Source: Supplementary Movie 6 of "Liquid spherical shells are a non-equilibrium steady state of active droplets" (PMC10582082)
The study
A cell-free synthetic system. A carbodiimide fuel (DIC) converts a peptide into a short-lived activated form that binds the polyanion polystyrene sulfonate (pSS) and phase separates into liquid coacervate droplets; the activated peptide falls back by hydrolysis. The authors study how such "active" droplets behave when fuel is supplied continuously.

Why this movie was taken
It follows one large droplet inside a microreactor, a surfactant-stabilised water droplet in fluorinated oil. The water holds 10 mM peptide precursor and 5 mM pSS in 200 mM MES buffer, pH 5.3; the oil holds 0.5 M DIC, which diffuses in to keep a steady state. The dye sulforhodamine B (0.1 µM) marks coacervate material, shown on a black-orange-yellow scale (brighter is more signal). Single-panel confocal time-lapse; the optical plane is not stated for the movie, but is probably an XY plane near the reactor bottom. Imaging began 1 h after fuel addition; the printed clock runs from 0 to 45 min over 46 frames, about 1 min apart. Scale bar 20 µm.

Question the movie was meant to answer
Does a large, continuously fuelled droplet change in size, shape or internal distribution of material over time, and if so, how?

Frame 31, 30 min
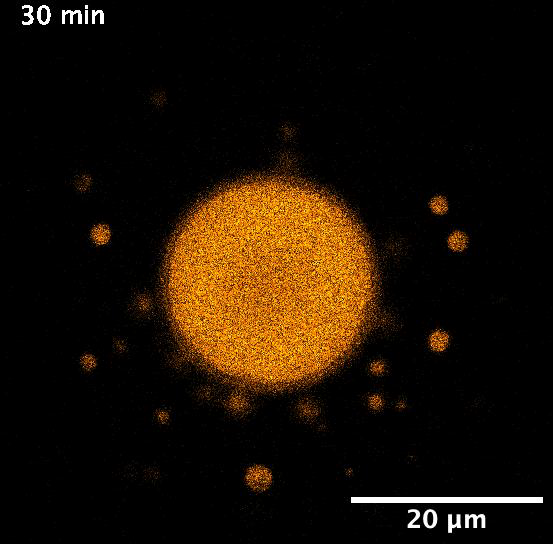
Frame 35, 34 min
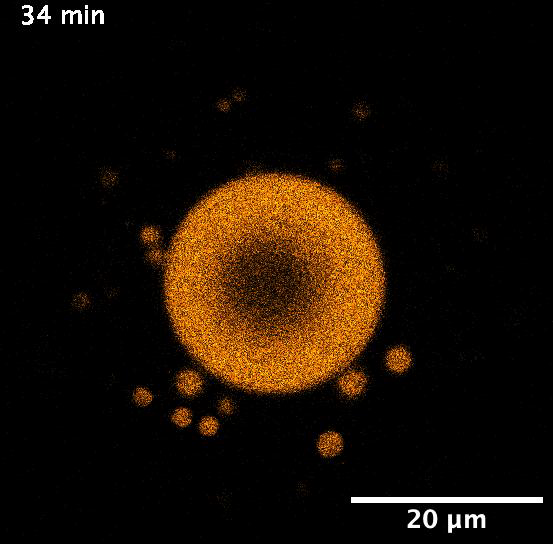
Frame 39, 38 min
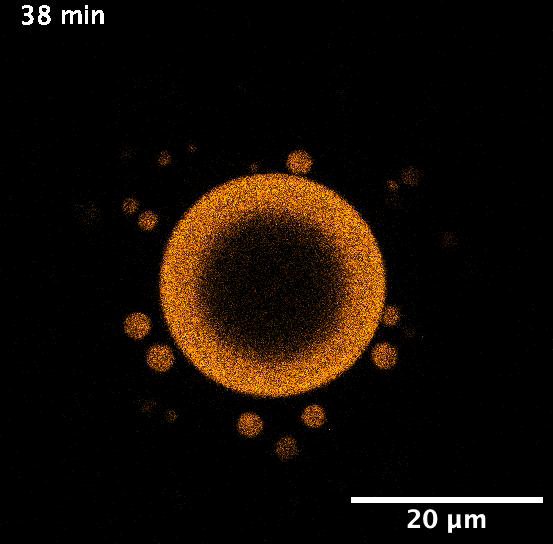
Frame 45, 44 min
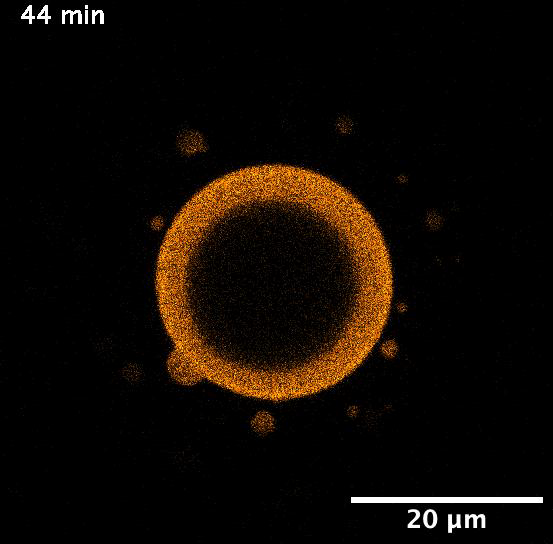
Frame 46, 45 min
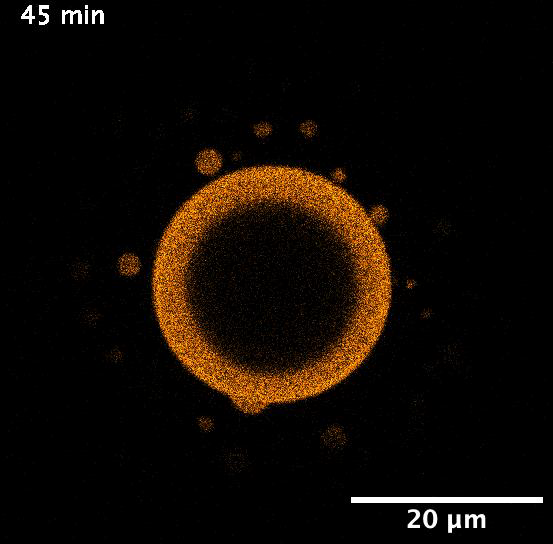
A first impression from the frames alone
The droplet hollows by continuous central thinning; a fixed shell revealed by focus drift does not fit. Seen: sulforhodamine B is even at 24 min. A faint diffuse central dip appears at 27-30 min, then the core deepens through intermediate levels to about 10 µm wide at 34 min, 15 µm at 38 min and 18 µm at 44-45 min. No discrete vacuole nucleates, drifts or merges, and the inner border stays more graded than the sharp outer rim. Inference: the notes left open that a moving plane uncovered an older core. Take the final shape (outer radius about 12.4 µm, core radius about 9 µm) as fixed concentric spheres and place the plane by the section's outer width. The core should then already look about 7 µm wide at 0 min, 10 µm at 24 min, 13 µm at 30 min and 15 µm at 34 min. The frames show no core, no core, a faint dip and about 10 µm. Under that geometry the hollowing is real and recent, even if focus moved. Passing through intermediate densities looks more like a core losing stability everywhere at once, as activated peptide runs short, than like nucleation of a water pocket. Axial blur near a young cavity could imitate part of the gradient.

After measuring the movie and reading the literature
Fuelled droplet's centre fades into a hollow core
In the one droplet filmed, a single smooth dark zone at the centre deepened and spread outward over about 15 minutes until the droplet was hollow, but a changing focal section and blur along the viewing axis mean the movie cannot say whether the core truly thins or a sharp water pocket grows just out of focus.

What cannot be settled comes first: this single movie has no z-stack, so neither a fixed focus nor the path by which the core empties can be tested.

A large coacervate droplet, fed continuously inside a microreactor, turns into a shell. The first reader saw a smoothly fading centre, argued that focus drift could not explain it, and read it as a core losing stability all at once.

The fading is there, in the one droplet filmed. The centre-to-ring ratio slips from about 1.06 to 1.01 by frame 25, passes below 1 at frame 27 and reaches 0.43 at frame 35, with sector errors near 0.01; a stable small droplet holds 1.02. The ring stays bright while the centre drops, so bleaching does not make the dip. The core half-width grows from 4.3 to 9.0 µm, with a border softer than the outer rim. No separate dark spot beats noise up to frame 35; the test finds strong in-plane vacuoles of 0.6 µm radius but misses faint ones. Batch-fuelled droplets in Movie 1 do show sharp, often off-centre vacuoles.

The focus argument fails in the form given. The object is a half dome standing on the reactor floor and it flattens during the movie, so concentric spheres are the wrong shape. The section also changes during onset: an out-of-focus halo disappears as the dip appears, and one fit describes frames 30-34 by a nearly fixed cavity and a falling plane. Against drift alone, the paper's 20-min image near the floor is solid, though I could not match it to a frame, and later frames still need a widening cavity. I infer recent, real hollowing at about 85%.

How the core empties stays open. Loss moves outward, half-fall at frame 33 in the middle and 42 at 8.5 µm, so it is not simultaneous. A smooth profile fits best; a sharp-walled dome blurred along the axis fits nearly as well, but needs an oddly shallow lens or a distant plane at onset. A compact pocket centred in the plane is disfavoured. A finished shell also has a soft inner border, so softness is not evidence of thinning.

The paper reports this transition, shows this droplet with a graded core at 35 min, and proposes the same cause, deactivation outrunning diffusion. I did not test that cause. A related fuelled system forms vacuoles for the same reason while dissolving. What is left as new is small: the timing and profile of one transition.

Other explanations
1. Older core uncovered by focus drift alone, about 12%. For: halo loss and rim sharpening overlap with onset; free-plane cap result in frames 30-34. Against: solid 20-min panel, not registered to a frame; the same fit needs the cavity to widen from 7.3 to 9.7 µm afterwards. The first reader's refutation is invalid: the object is a floor-wetting half dome, not concentric spheres, and it changes shape. The predicted core widths (I get 7.5-9.5 µm at frame 1) therefore test nothing.
2. Compact sharp vacuole centred in the imaged plane, about 3%: sphere model rms 21-50 over frames 31-37; no local dark spot.
3. Sharp pocket nucleating off-plane and blurring in: open. A fixed-plane, fixed-aspect cap fits worse (mean rms 11.5, up to 20 at frame 34), so it needs changing shape or plane.
4. Bleaching, dye loss or display scaling as cause of the dip: under 2%; centre falls about 10-fold by frame 37 while the ring falls about 10%. A slower general dimming exists and its cause is untested.
5. Many small or faint vacuoles: not excluded below about 0.6 µm radius or at low contrast.

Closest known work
PMC10582082 (source, opened): same droplet, same core-instability cause; differs in not analysing the path of the transition.
PMC9828839 (opened, passages only): fuelled pSS-peptide droplets form a vacuole when deactivation outcompetes activation; batch fuelled, during dissolution, described as nucleation of a dilute phase, with pU entering the core.
PMC10847435 and PMC8894376: abstract openings only, not opened; core-shell or hollow condensates with other drivers.
Left as new: only the timing and profile measurements of one droplet. Five searches of open titles and abstracts found no test of thinning against nucleation, which is weak evidence of absence.

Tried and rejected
First texture measure showed excess in frames 32-37; for frames 24-35 it vanished after removing low-order harmonics. Sphere-in-plane model rejected. Fixed-plane, fixed-aspect cap rejected as sole account. Bleaching rejected as cause of the dip. Concentric-sphere test rejected as wrong geometry. Matching Fig. 4b panels to frames worked, by eye only, for 45 min and not for 0, 20 or 35 min. Graded inner border as a sign of thinning rejected: Movie 5's finished shell keeps a wider inner than outer edge.

